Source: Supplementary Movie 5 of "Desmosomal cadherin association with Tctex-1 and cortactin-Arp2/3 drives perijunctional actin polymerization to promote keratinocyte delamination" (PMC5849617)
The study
The authors examine desmoglein 1 (Dsg1), a desmosomal cadherin of the epidermis, and its binding partners, and test how it affects the actin cytoskeleton, cell junctions and cell behaviour in human keratinocytes and in MDCK cells, a dog kidney line that forms a simple epithelium and does not normally make Dsg1.

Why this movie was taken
It shows living MDCK cells made to express Dsg1 tagged with GFP; a companion movie shows MDCK cells expressing GFP alone as the control. Cells were seeded to confluency on porous Transwell inserts (0.4 µm pores) and grown for 24 h before recording. Single panel: green is Dsg1-GFP, overlaid on a greyscale transmitted-light view of the culture (type not stated). Recorded on a Nikon Biostation with a 40× objective, one image every 5 min for more than 12 h. No clock or scale bar is visible in the frames supplied.

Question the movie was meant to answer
How do the cells of an MDCK layer behave over many hours when they express Dsg1-GFP?

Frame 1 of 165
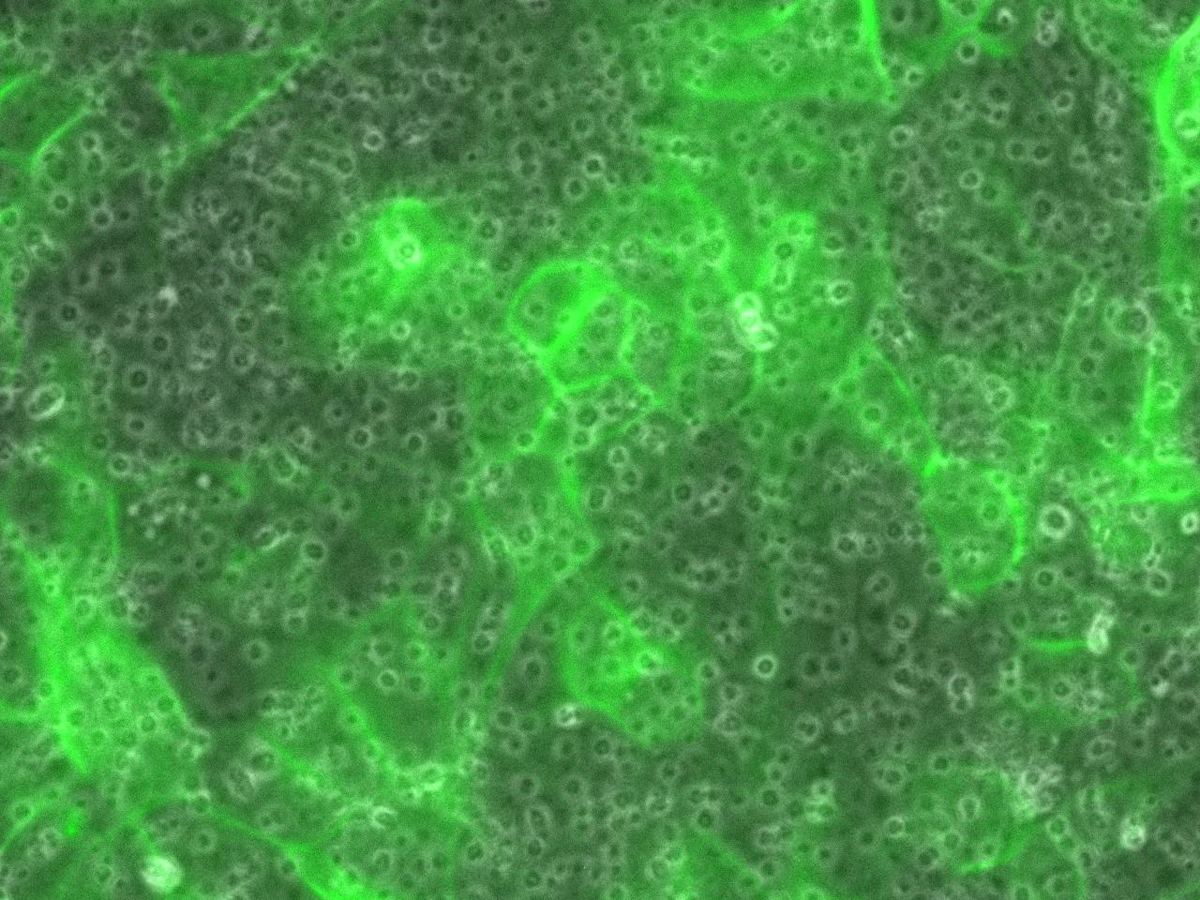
This is a simple epithelium asked to carry a junction protein it does not normally make. MDCK cells form a single polarised sheet, held together by E-cadherin adherens junctions linked to actin and by desmosomes linked to keratin. Dsg1 is a desmosomal cadherin: its outer part binds cadherins on the neighbouring cell, and its tail recruits plakoglobin and other plaque proteins. In epidermis, it appears as keratinocytes leave the basal layer and differentiate, so the experiment asks whether Dsg1 alone changes how cells sit, move or stay within a layer.

At the start, 24 h after seeding, Dsg1-GFP expression is uneven but much of the sheet carries it at its borders. The central cluster of polygonal cells is outlined most strongly, and similar outlines tile much of the field, which fits delivery to cell–cell contacts. Several darker areas also show faint Dsg1 outlines, so they hold weakly expressing cells; in the darkest patches, cells without Dsg1-GFP and bare filter can't be told apart. A few expressing cells look compact and bright, perhaps rounded or raised, but one frame cannot establish their height. The many small rings are filter pores, not organelles, and they hide most outlines in transmitted light.

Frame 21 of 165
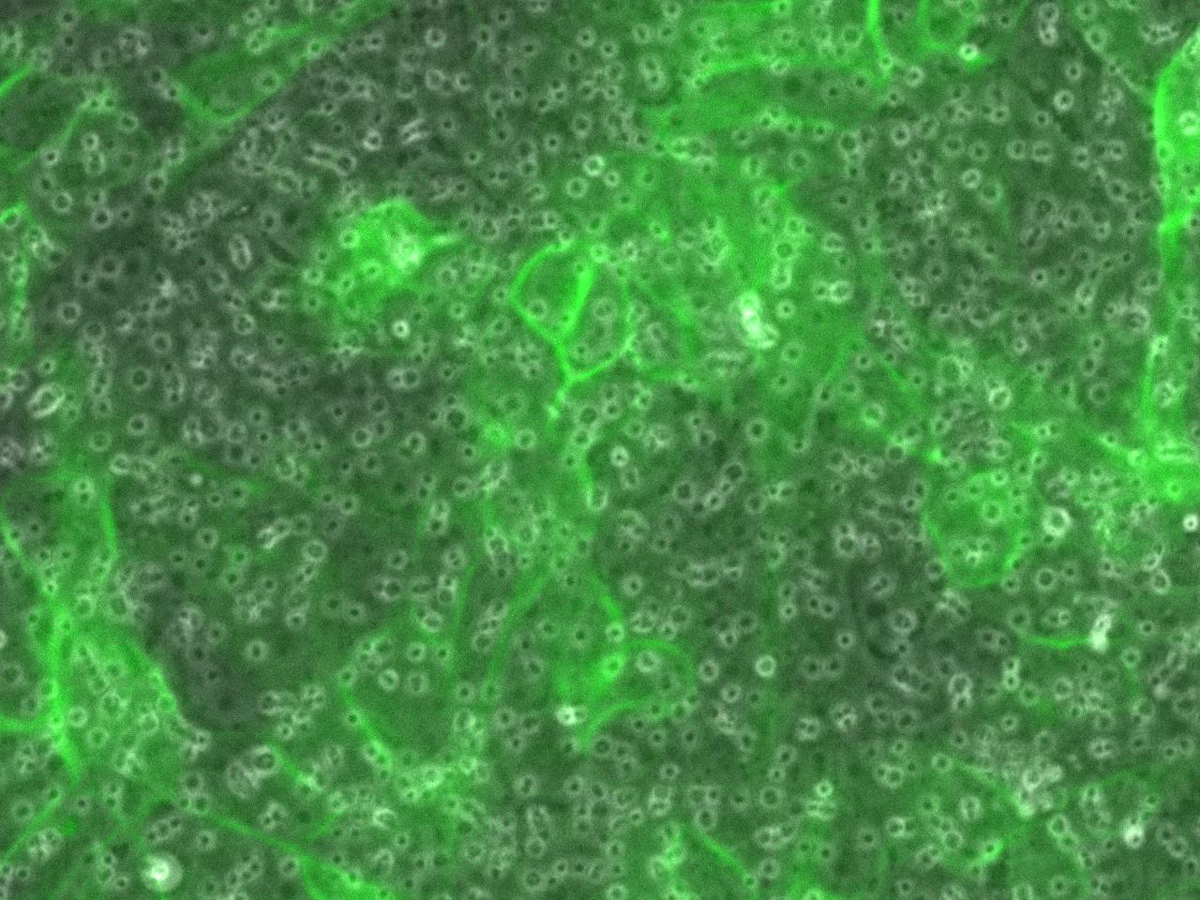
The layer stays joined while its cells slowly reshape their contacts, and no expressing cell clearly leaves it in these 100 minutes. In the central cluster, the border shared by two Dsg1-expressing cells narrows by about a third and gains contrast, while their outer outline persists. A broad band suggests a slanted contact seen partly face-on, so the cells are probably bringing that lateral wall upright, although a small focus change could add to the sharpening.

The neighbours keep their contacts too, but change shape. The outlines of the cells just below the cluster stay continuous. Farther down, a diffuse patch resolves into two adjoining cells with curved, Dsg1-rich edges. The bright cell beside the cluster draws in its broad lower margin, exposing a dimmer neighbour with its own Dsg1 outline. The short point that sharpens on this side within the first 40 minutes follows the upper edge of that neighbour, so it is more likely a shared contact than a protrusion. Such remodelling needs actin-driven force and junction turnover, but MDCK cells also do this without Dsg1, so the cause remains open.

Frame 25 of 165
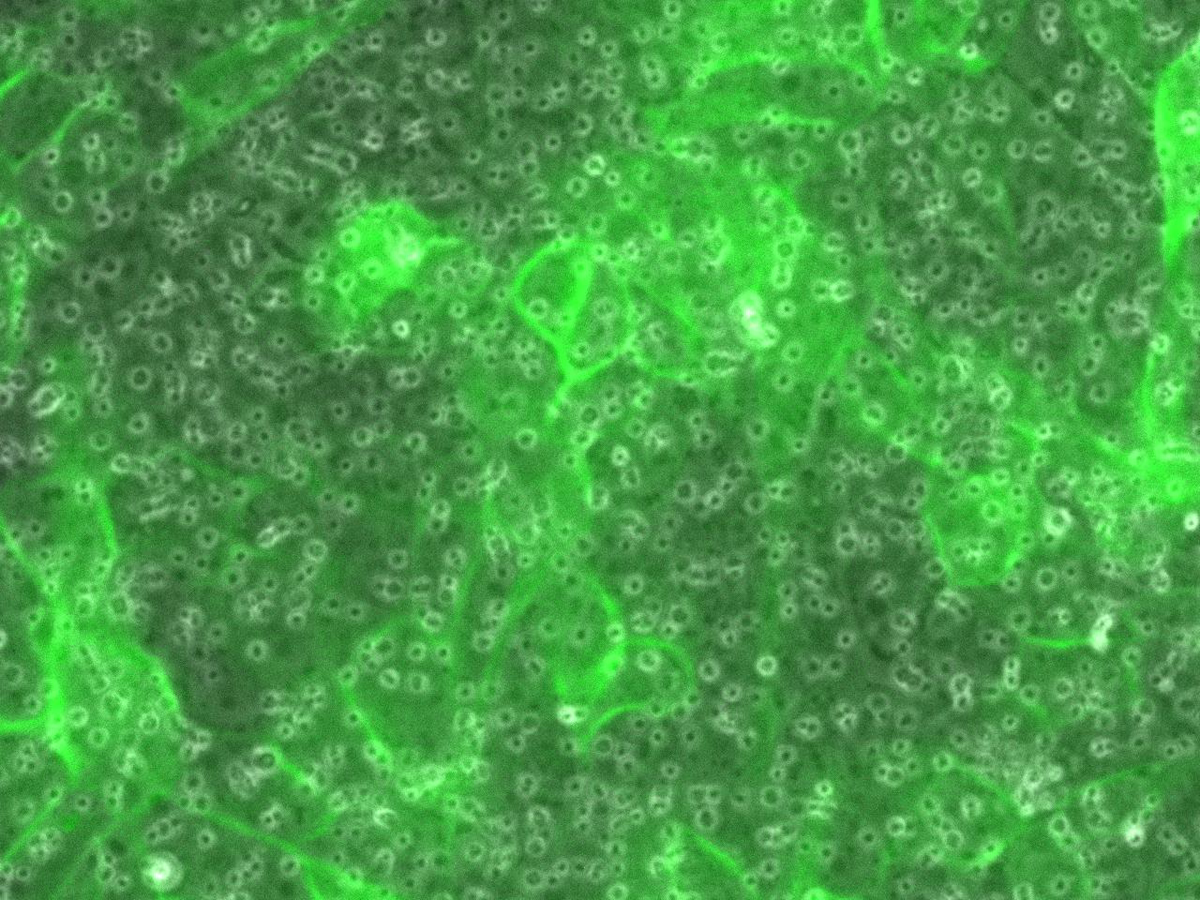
The sheet is essentially holding its arrangement over these 20 minutes. The two cells of the central cluster keep the same outline and three-way meeting point, and no expressing cell divides, rounds up or leaves the layer. Their shared border looks slightly broader at the end, but its apparent width rises in whichever frames the whole field is brighter, so this does not show the contact tilting back.

The bright cell beside the cluster keeps its contact with the dimmer, Dsg1-outlined neighbour, including the pointed edge between them, which neither extends nor retracts clearly, as a stable junction would behave. The lower expressing cells also keep their curved, Dsg1-rich edges.

Dsg1-GFP looks brighter at the end, but the rise extends across the field, including dark areas, so it is not good evidence for new synthesis or junction delivery. Contact remodelling here is evidently slow, with cells holding their neighbours for tens of minutes.

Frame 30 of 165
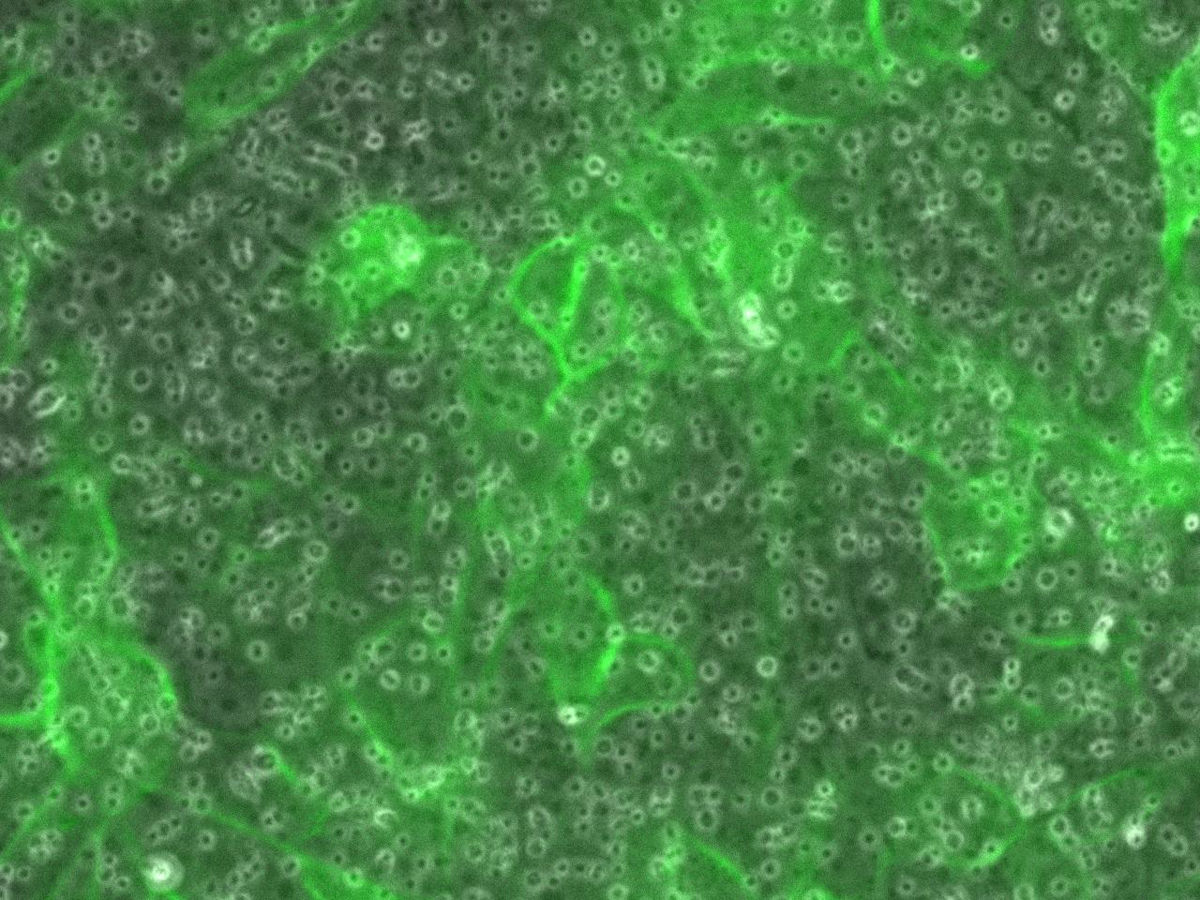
An elongated part of the sheet beside the central cluster is being stretched, while the cluster itself holds. On the side away from the bright cell, oblique Dsg1-rich borders are already visible at frame 24. They straighten and brighten through frames 28 and 29 until they run as nearly parallel strands past the cluster, and the small cell next to the pair is drawn out along them. At frame 30 the strands begin to lose their clean lines. The pair's shared border and three-way junction stay recognisable throughout.

Curved edges giving way to straight ones over about 25 minutes suggest rising tension, probably as actomyosin pulls on the contacts or a neighbouring cell contracts. A local change in height relative to focus could contribute. Remodelling is therefore uneven: some edges are drawn taut within tens of minutes while adjacent junctions hold.

The bright cell keeps its contact with its dimmer neighbour, and no cell clearly leaves the layer. Dsg1-GFP brightness fluctuates across the whole field, so the final dimming does not show protein loss.

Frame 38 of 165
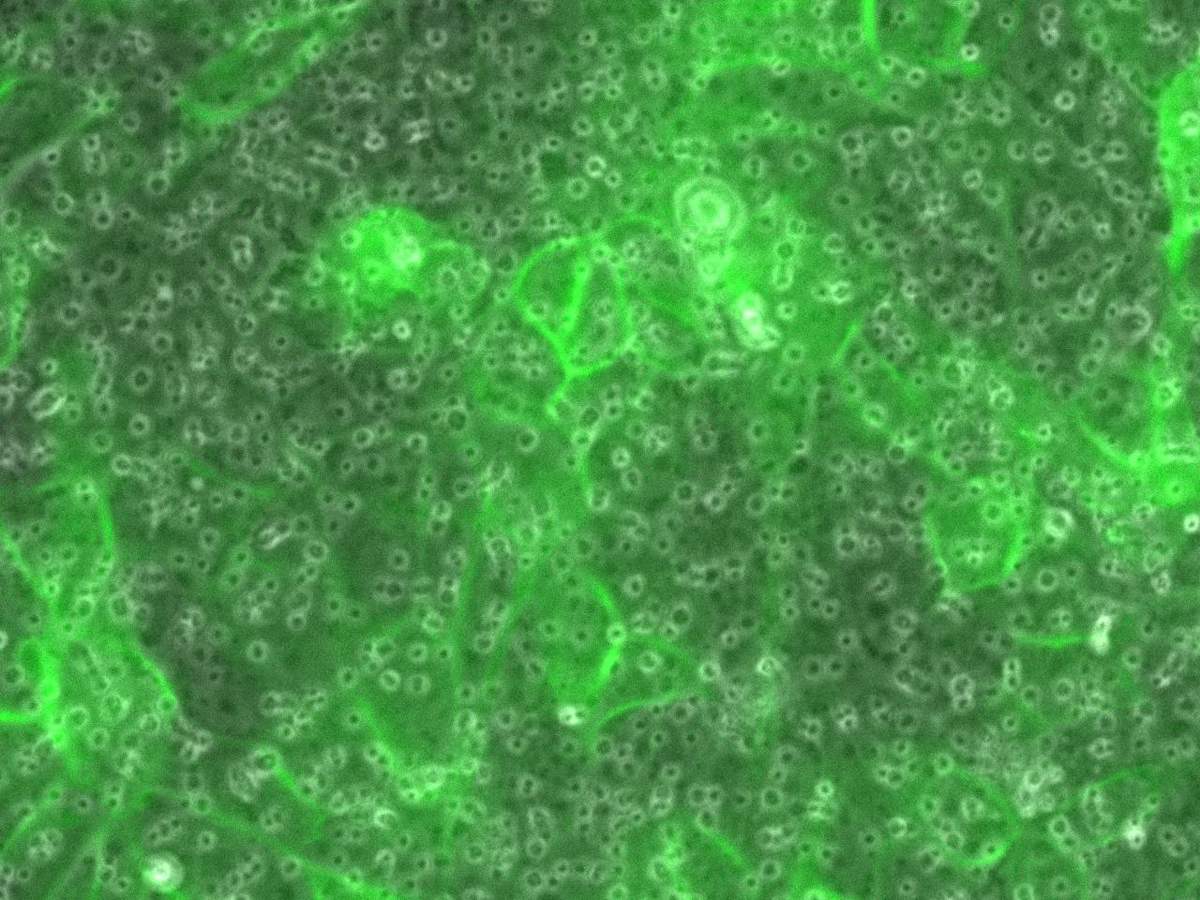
A cell beside the central pair has probably been squeezed up out of the sheet. Within one 5-minute step (frames 30 to 31), a round body appears where the oblique Dsg1 strands had been drawn taut. Its concentric rings are those of a sphere out of focus, probably above the layer. It stays, shifting only slightly, for at least 35 minutes, so it is probably still tethered. Dsg1-GFP gathers into a compact patch at its base as the strands collapse, and the pair's outer edge becomes distinct again, as if neighbours were closing beneath it.

In other epithelia, neighbours extrude a cell by contracting an actomyosin ring around it. Mitotic rounding or a floating cell settling here remain possible, but the preceding local tension favours extrusion. I therefore now read the straightening of those borders as a likely prelude to this event. The lower expressing cell also draws its curved edge into a point, while the pair's shared junction holds.

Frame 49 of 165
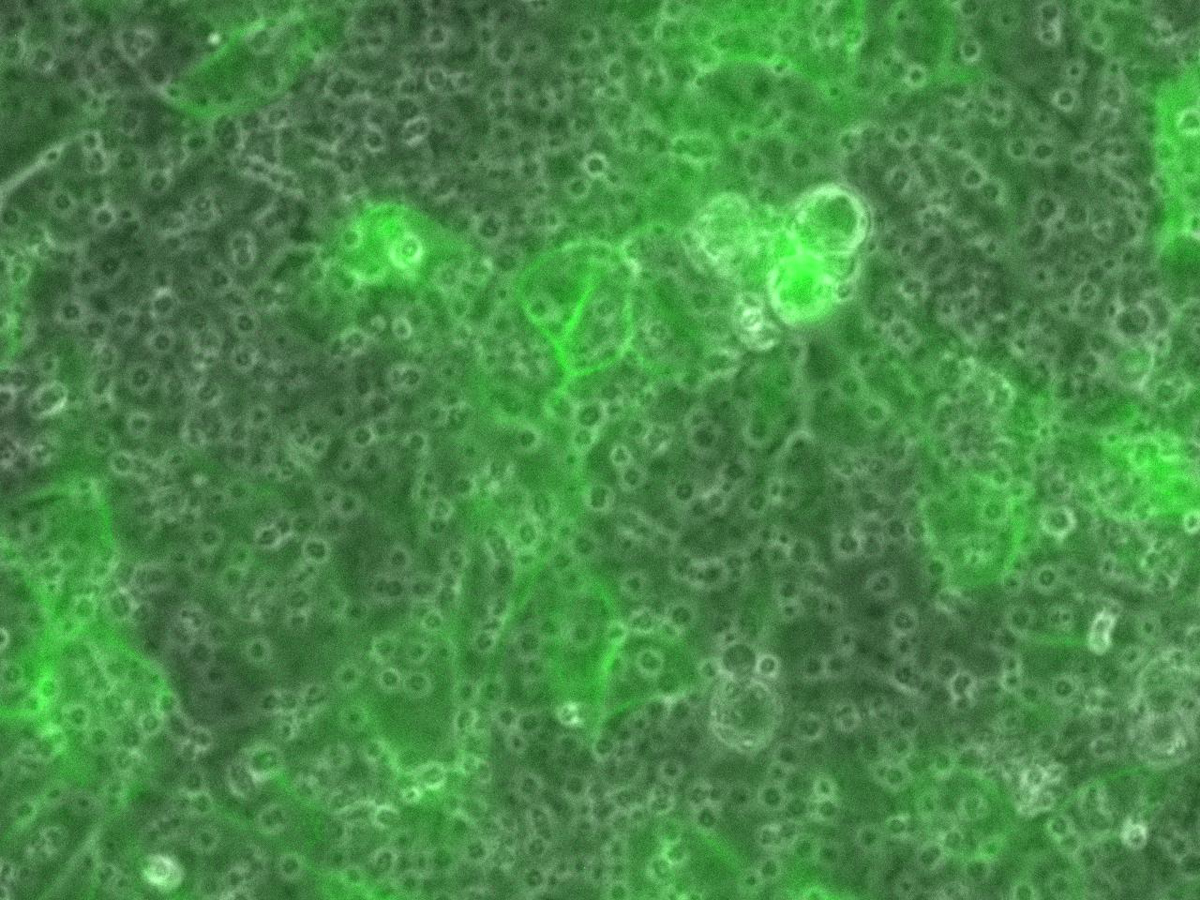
A second Dsg1-expressing cell, or a joined pair, pulls itself together and rounds up beside the body that rose earlier. Its far edge sharpens by frame 40 and becomes a refractile arc by frame 43. It then contracts quickly, and by frame 47 two touching spheres sit there, one rich in Dsg1-GFP and one dimmer with a bright rim. A long, tapering Dsg1-labelled extension that had run from the body of this cell far across the sheet is gone by frame 48, so the cell probably retracted it as it rounded. Pale strands converge beneath the spheres, probably borders of neighbours drawn inward or the remains of that extension.

This strengthens the extrusion reading, probably driven by actomyosin contraction, though detachment isn't shown. Division seems less likely, since no single rounded stage is seen and Dsg1 is unequally shared; two cells, or one with a large bleb, fit better.

Another round body appears beside the lower expressing cell by frame 40 with little Dsg1-GFP, so rounding may not require strong expression. Dsg1 borders blur across the whole field between frames 41 and 42, a focus step rather than junction loss, and the central pair keeps its junction throughout.

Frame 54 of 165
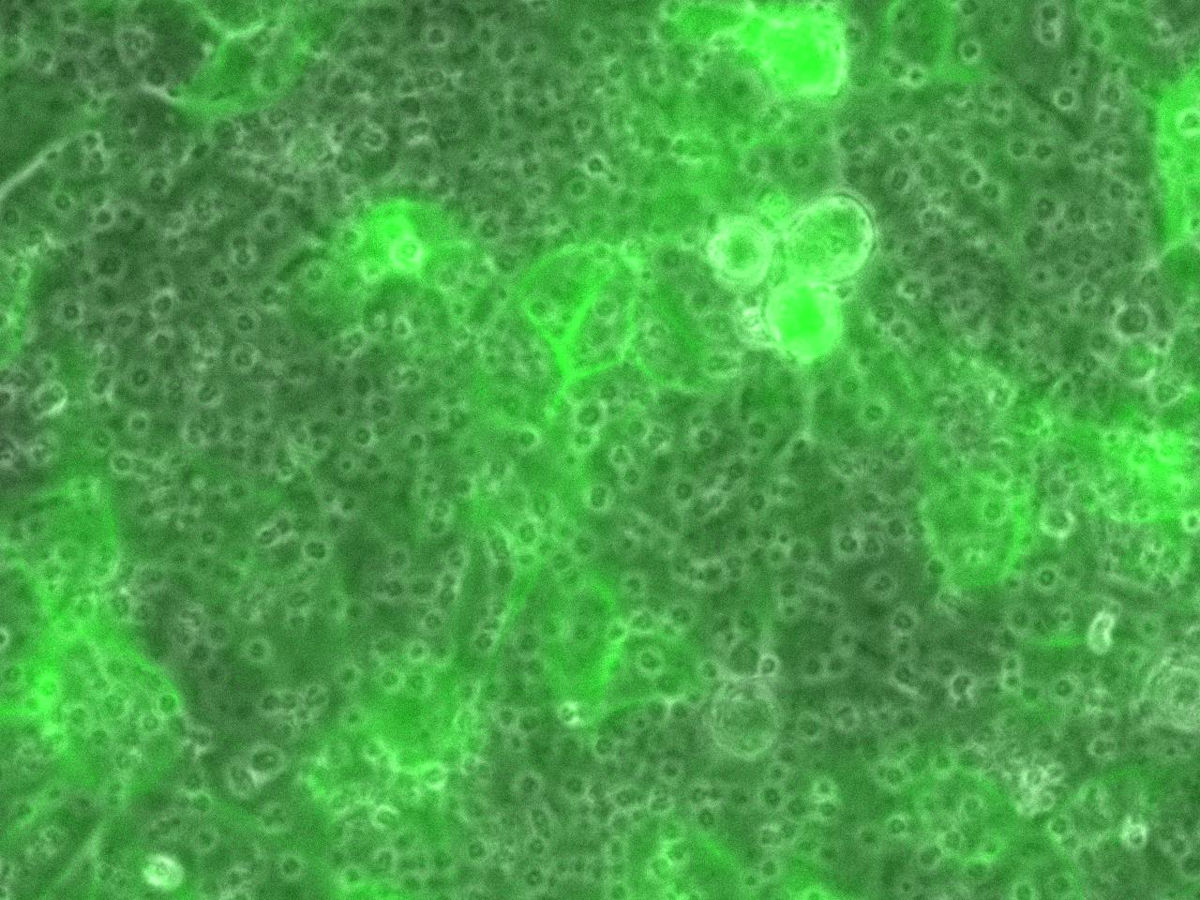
Another Dsg1-expressing cell pulls in its spread body, this time apart from the rounded group. The broad cell above that group holds its shape through frame 51, draws its lower margin into an oblique edge in frames 52 and 53, then within one 5-minute step gathers into a compact, intensely labelled mass with a trailing arm. Concentrating the same Dsg1-GFP into a thicker body would explain its brightening without new synthesis. Cortical actomyosin contraction with loss of attachment is probable, but lifting isn't yet shown, and mitotic rounding remains possible.

The three round bodies stay clustered, so they are probably still tethered. The Dsg1-rich sphere shifts away from its partner, leaving two distinct rounded bodies; neither reflattens. The dimmer partner now shows more Dsg1-GFP, partly from a field-wide rise, so unequal labelling is weaker evidence against division than I suggested. The first body becomes smaller and sharper, through compaction or a height change. The central pair keeps its junction, so contraction remains selective.

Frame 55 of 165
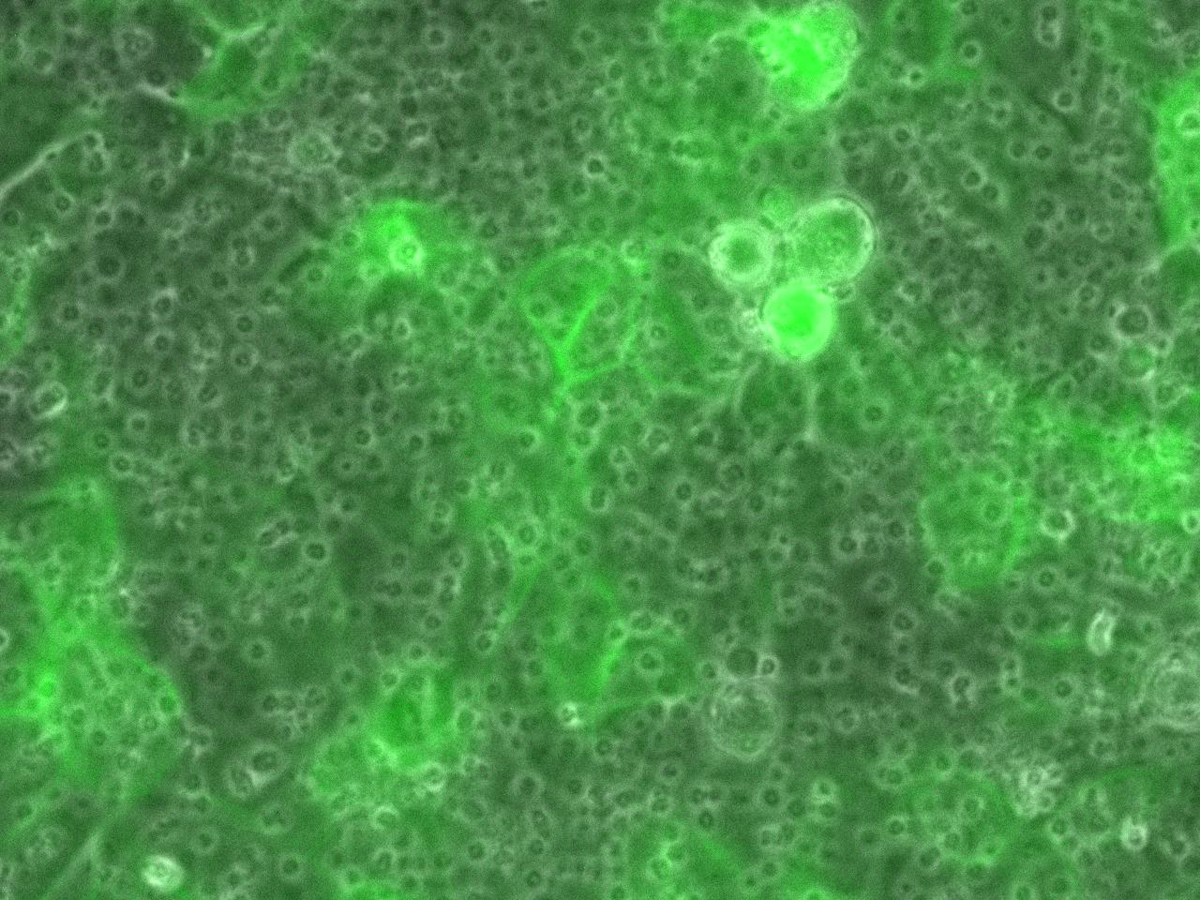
The contracting cell above the rounded group continues to round up: over this 5-minute step its smooth, compact mass becomes lobed and gains a refractile rim on its far side, while its arm stays attached. Lobes fit blebbing, in which cortical actomyosin pressure pushes membrane outward. This favours contraction with lifting, though mitotic rounding isn't excluded and detachment isn't shown.

The three round bodies remain grouped and none respreads. Just beneath the Dsg1-rich sphere, a curved pale border now joins the straight strand. It could be the margin of another cell beginning to draw in, or a neighbour reaching under the sphere as closure of the sheet would require; one step cannot tell these apart.

Farther away, the expressing cell toward the lower left draws its diffuse Dsg1-GFP into a more defined, ring-like patch even as the whole field dims, possibly an early contraction. The central pair keeps its junction.

